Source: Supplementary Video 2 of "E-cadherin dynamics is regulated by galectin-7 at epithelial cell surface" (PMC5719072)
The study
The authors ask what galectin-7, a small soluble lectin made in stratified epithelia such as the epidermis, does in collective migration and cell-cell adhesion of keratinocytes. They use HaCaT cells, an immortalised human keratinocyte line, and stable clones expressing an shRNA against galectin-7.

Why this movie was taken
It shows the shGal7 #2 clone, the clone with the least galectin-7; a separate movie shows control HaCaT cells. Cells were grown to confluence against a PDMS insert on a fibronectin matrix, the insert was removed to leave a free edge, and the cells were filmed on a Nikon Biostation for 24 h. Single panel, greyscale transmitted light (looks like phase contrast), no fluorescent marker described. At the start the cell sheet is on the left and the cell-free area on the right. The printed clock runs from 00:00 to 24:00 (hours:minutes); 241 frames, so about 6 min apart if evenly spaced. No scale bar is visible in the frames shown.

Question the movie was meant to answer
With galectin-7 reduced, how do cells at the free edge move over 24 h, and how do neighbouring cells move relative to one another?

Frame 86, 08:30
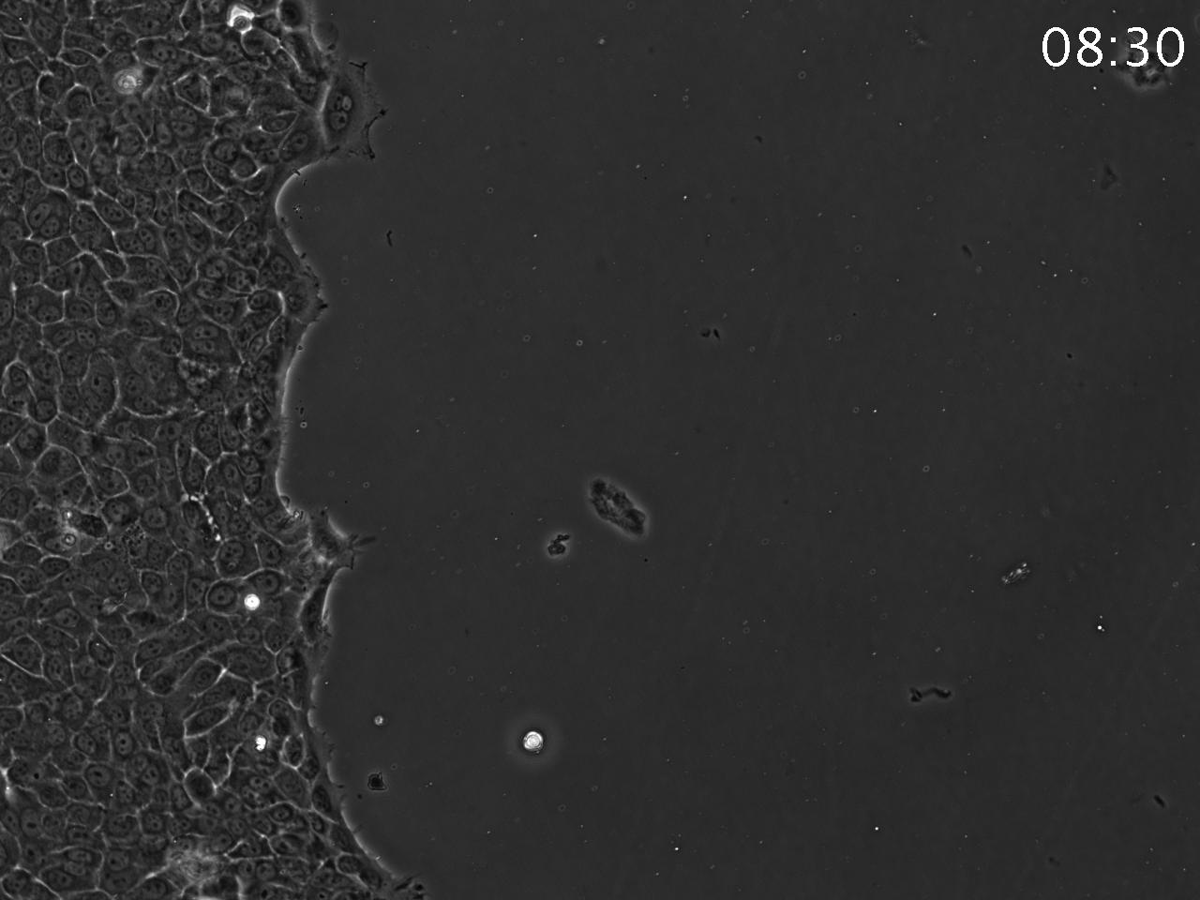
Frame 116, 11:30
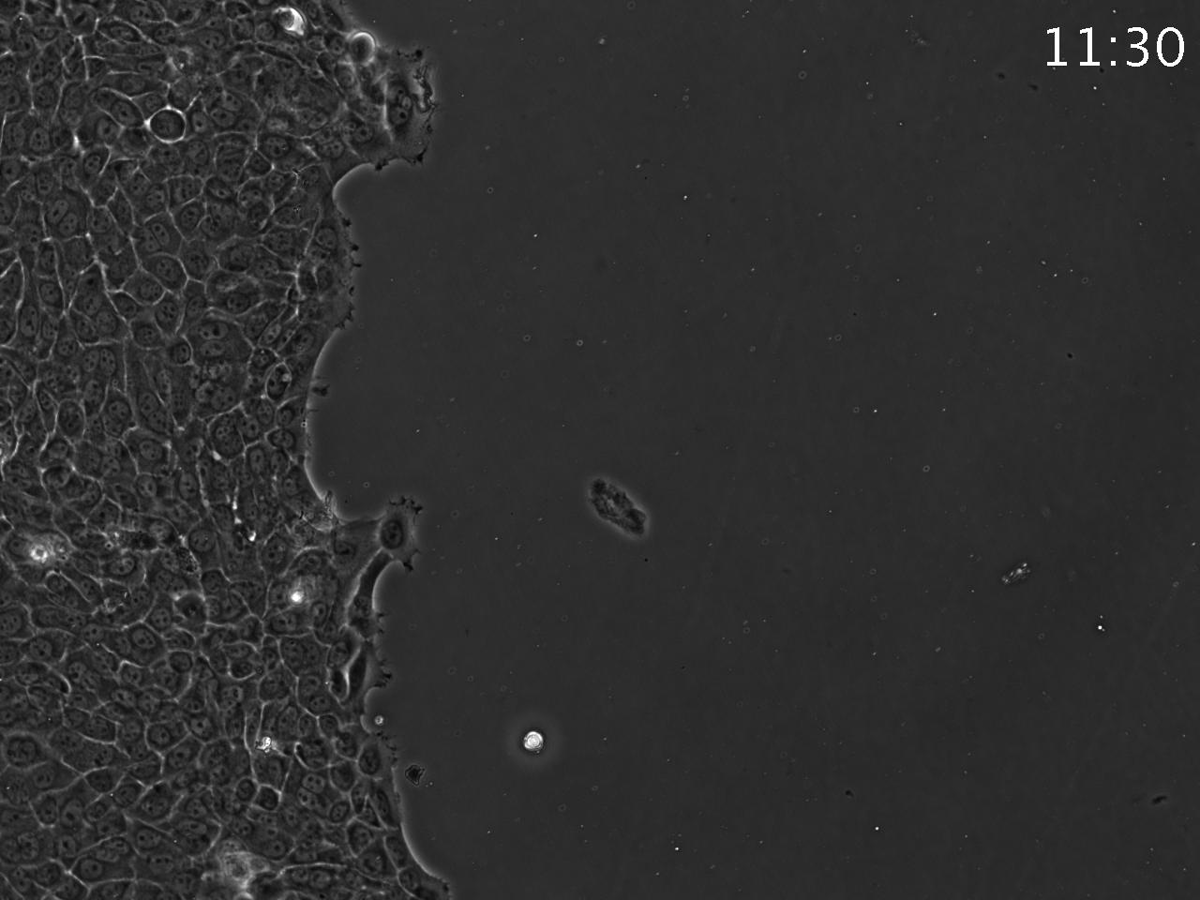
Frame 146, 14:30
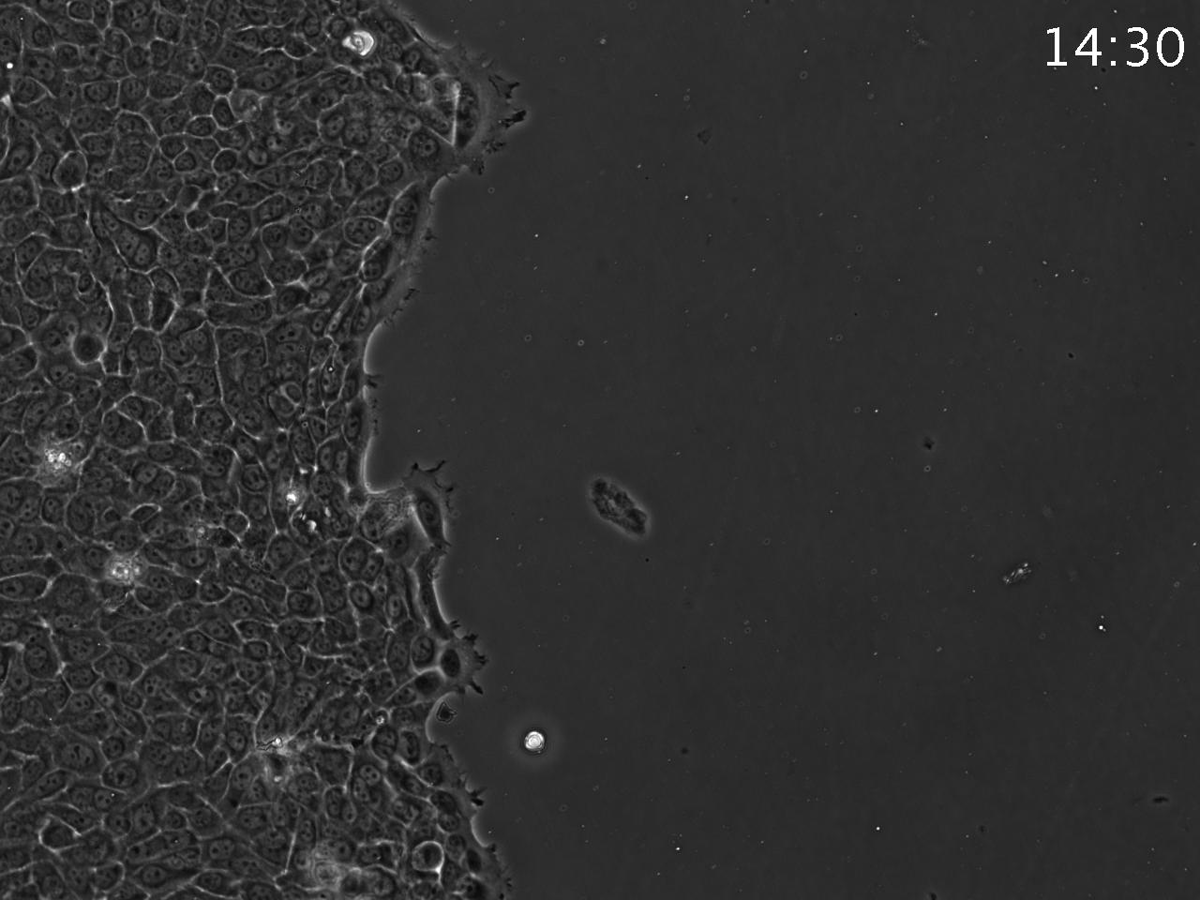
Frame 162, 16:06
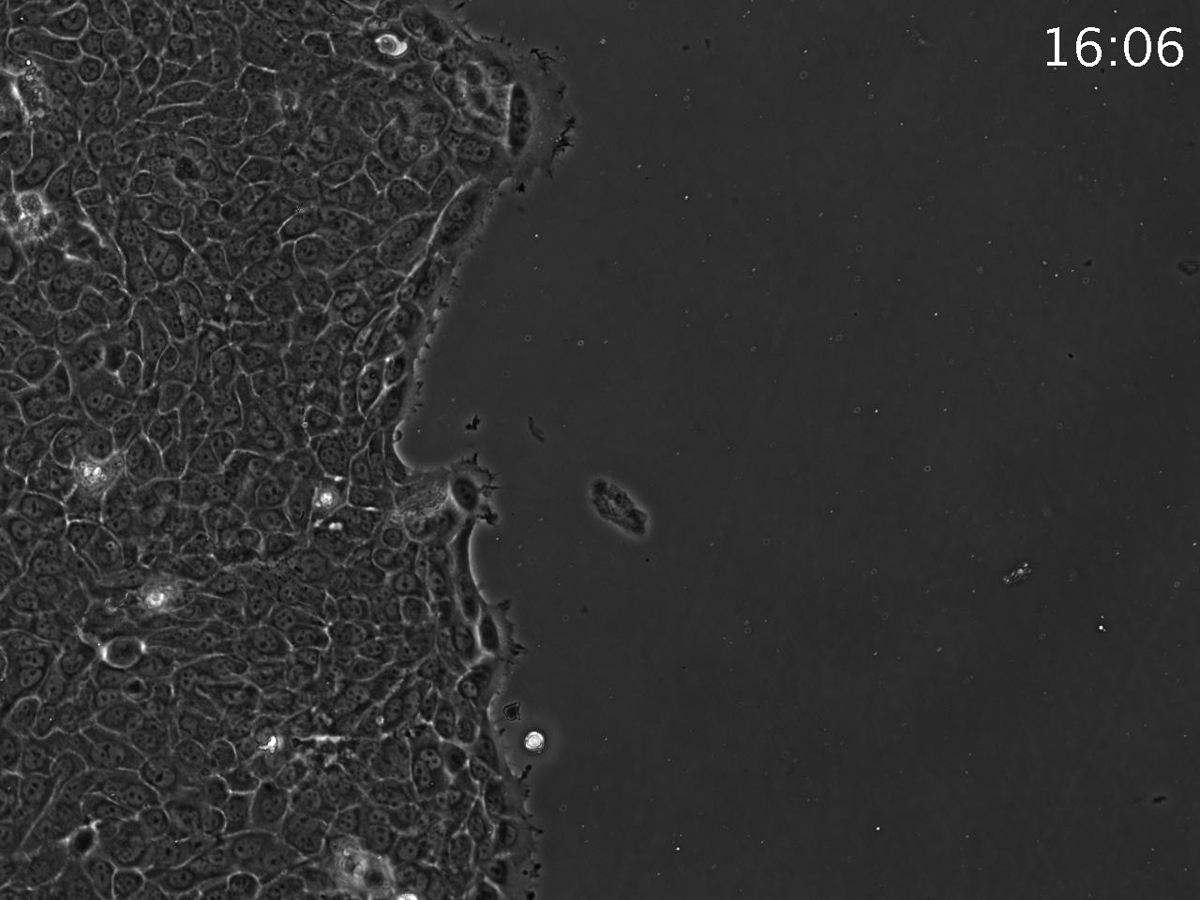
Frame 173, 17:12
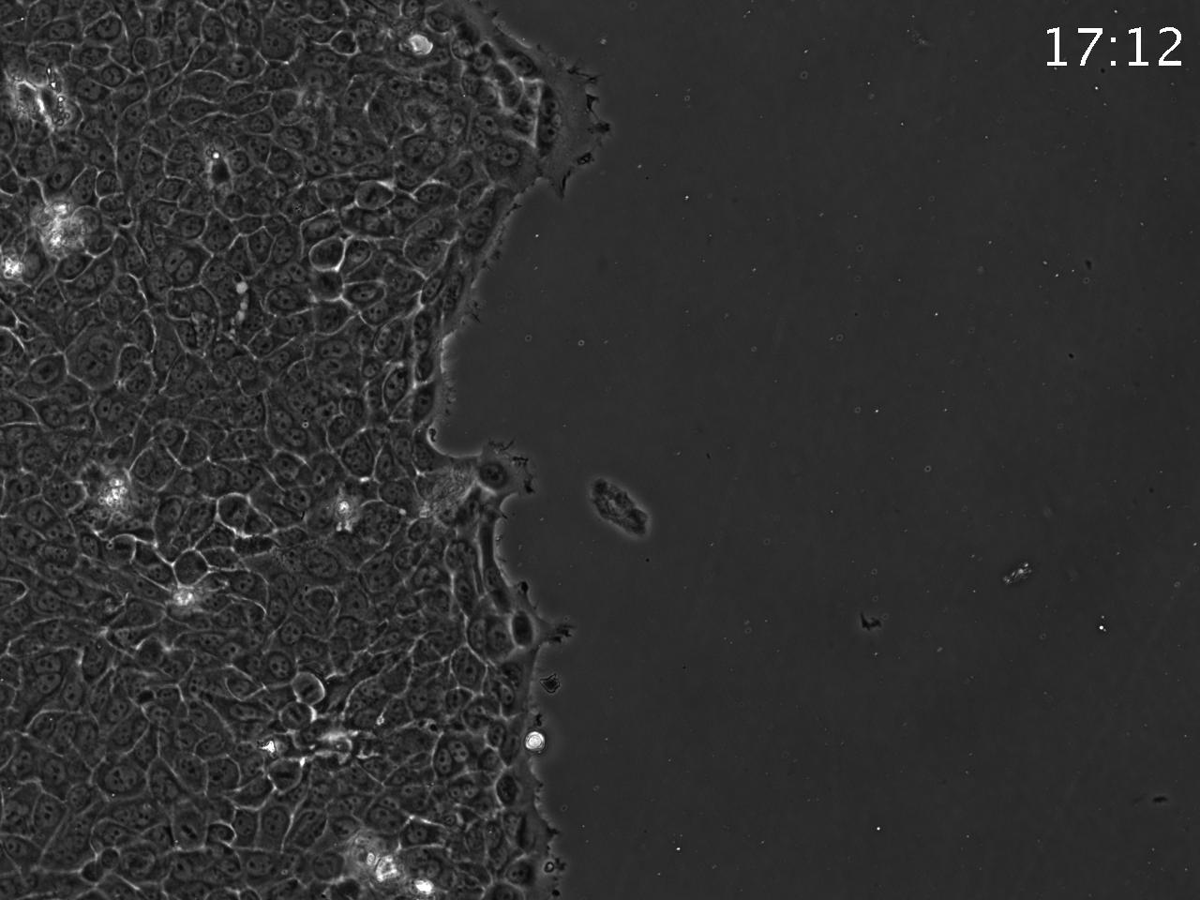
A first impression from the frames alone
Leaders converge along the margin while the interior slips the other way. Seen: the middle leader slides along the margin toward the upper leader from before 11:30, well before it meets the granular body at about 20:24, so the obstacle cannot explain the whole slide. The arc between them shortens to very roughly half its early length by eye, while the arc on the leader's other side widens. Deep landmarks meanwhile slip in the opposite direction. Inference: this is a slow shear or partial vortex, perhaps driven by shortening of a contractile arc between leaders or by chirality in the flow. It is a different kind of relative motion from neighbour exchange.

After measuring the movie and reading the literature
A leader cell slides along the edge
In one film of a skin-cell sheet with reduced galectin-7, one leading cell creeps sideways along the free edge while, for part of the time, cells behind it drift the other way; the one control film shows edge-against-interior slips of similar size about as often, and the cause is untested.

What drives the slide cannot be tested on these films: there is no actin or myosin label, no cut and one movie per condition. What follows is one leader in one knockdown movie, with one control.

The core observation is real. The field is steady, with fixed debris moving at most about 3 px in 24 h. The middle leader can be followed as apparently one cell from frame 56 to 241, less surely at frames 76-91. It climbs 205 px along the margin, about 113 px of it before touching the granular body at frame ~205. After contact its sideways speed rises about 2.4-fold, so the obstacle cannot explain the start but may explain the fast end.

Opposed slip is present but intermittent: clear in 2 of 6 time windows behind the leader, weak in one more. Over the later movie 28 of 32 interior tracers and 3 of 4 tracked landmarks moved down. The interior is nearly still sideways when the leader is fastest.

'Converging leaders' overstates it, because only one of the two moves. The chord between them falls 39%. The arc's contour falls about 10% net in the better measure and 39% in a less stable one, so arc shortening is unsettled. On the other side, the next bump travels up with the leader, and the lower apex at the end is not the early one.

The control limits the significance: strong slips occur in 5 of 36 windows against 6 of 36 here, and opposite-sign windows in 5 against 7. Two measurements cut the other way. Mean slip is -0.29 here and +0.11 in the control, and curl is negative in 5 of 5 periods here but positive in 4 of 5 in the control. A persistent shear in this movie is therefore possible; a handedness shared by both movies is not supported.

My inference (about 60%) is oblique movement of a leader and its neighbours over a wandering lateral flow of the sheet. Against it, the lamella shows no upward bias before contact; it does from frame 217. A tensile arc (about 25%) stays open, since margin flow converges on the bay and concave fronts can form actin cables.

The source paper plots sideways fanning of front cells and reports reduced directionality and correlation length; the passages read do not describe this slip. Nothing here links it to galectin-7. It is a modest new case of known leader and sheet behaviour.

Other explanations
1. Contractile arc pulls the middle leader (about 25%). For: smooth concave bay with tangentially elongated margin cells; margin vy at frames 117-176 is +0.15 to +0.48 for y < 200 and -0.41 to -0.50 for y > 400, converging on the arc; chord -39%. Against: contour nearly flat at frames 86-165 (476 to 469) while the leader already climbs, and only about -10% net in the better measure; the upper leader hardly responds; small ruffles on the arc later. No actin or myosin label: untested.
2. Slow shear, partial vortex or chiral flow (about 10%). For: curl negative in 5 of 5 periods here (-0.0005 to -0.0033 per frame). Against: positive in 4 of 5 periods in the control (-0.0003 to +0.0044), so no handedness shared by the two movies; spatial sd about 0.011, and no closed vortex shown. A sign difference between clones cannot be tested with one movie each.
3. Granular body deflects the leader (late phase only). Cannot explain frames 56-203; the 2.4-fold rise in lateral speed coincides with contact. n = 1 contact.
4. Stage drift: excluded at this size.
5. Serial replacement of the leader: unlikely from frame 100, not excluded at frames 76-91.
6. Galectin-7 effect: untested, one movie per condition; slip frequency is similar in the control.

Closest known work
Nearest opened: PMC5719072 (source): sideways fanning of front cells and reduced correlation length, from the same kind of movie; differs in not separating margin from interior. PMC6110746 (passages opened): MDCK leaders, spacing set by force correlation length, peripheral actin cables, followers pull leaders; no leader translating along the margin in the passages read. PMC10482382 (passages opened): actin cables at concave fronts, crawling at convex fronts in MDCK; same geometry, no sliding leader. PMC11023636 (passages opened): keratinocyte leader formation and coordinated directionality; a boundary condition allows cell flux roughly parallel to the wound edge. PMC12527913, PMC4510701 (abstracts only): curvature-dependent crawling versus purse-string. PMC7723264 (abstract only): keratinocytes bypass immobile obstacles. Left as new: a description of one leader sliding about 205 px along the edge with intermittent counter-slip 2-3 rows behind.

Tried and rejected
Drift as cause (rejected). First segmentation and PIV script did not complete for both movies; rewritten. Arc contour: first version unstable, remeasured with the granular body masked, still noisy, and the two versions disagree on net shortening (-39% vs about -10%). Lamella polarity as a test of crawling: not supportive before contact. Curl: consistent sign within this movie, mostly opposite sign in the control. Searches for leader coalescence and tangential margin flow gave no direct match, weak evidence of absence. No printed pixel size found in the passages read, so values are in pixels. Not possible here: laser cut, actin/myosin imaging, replicates.

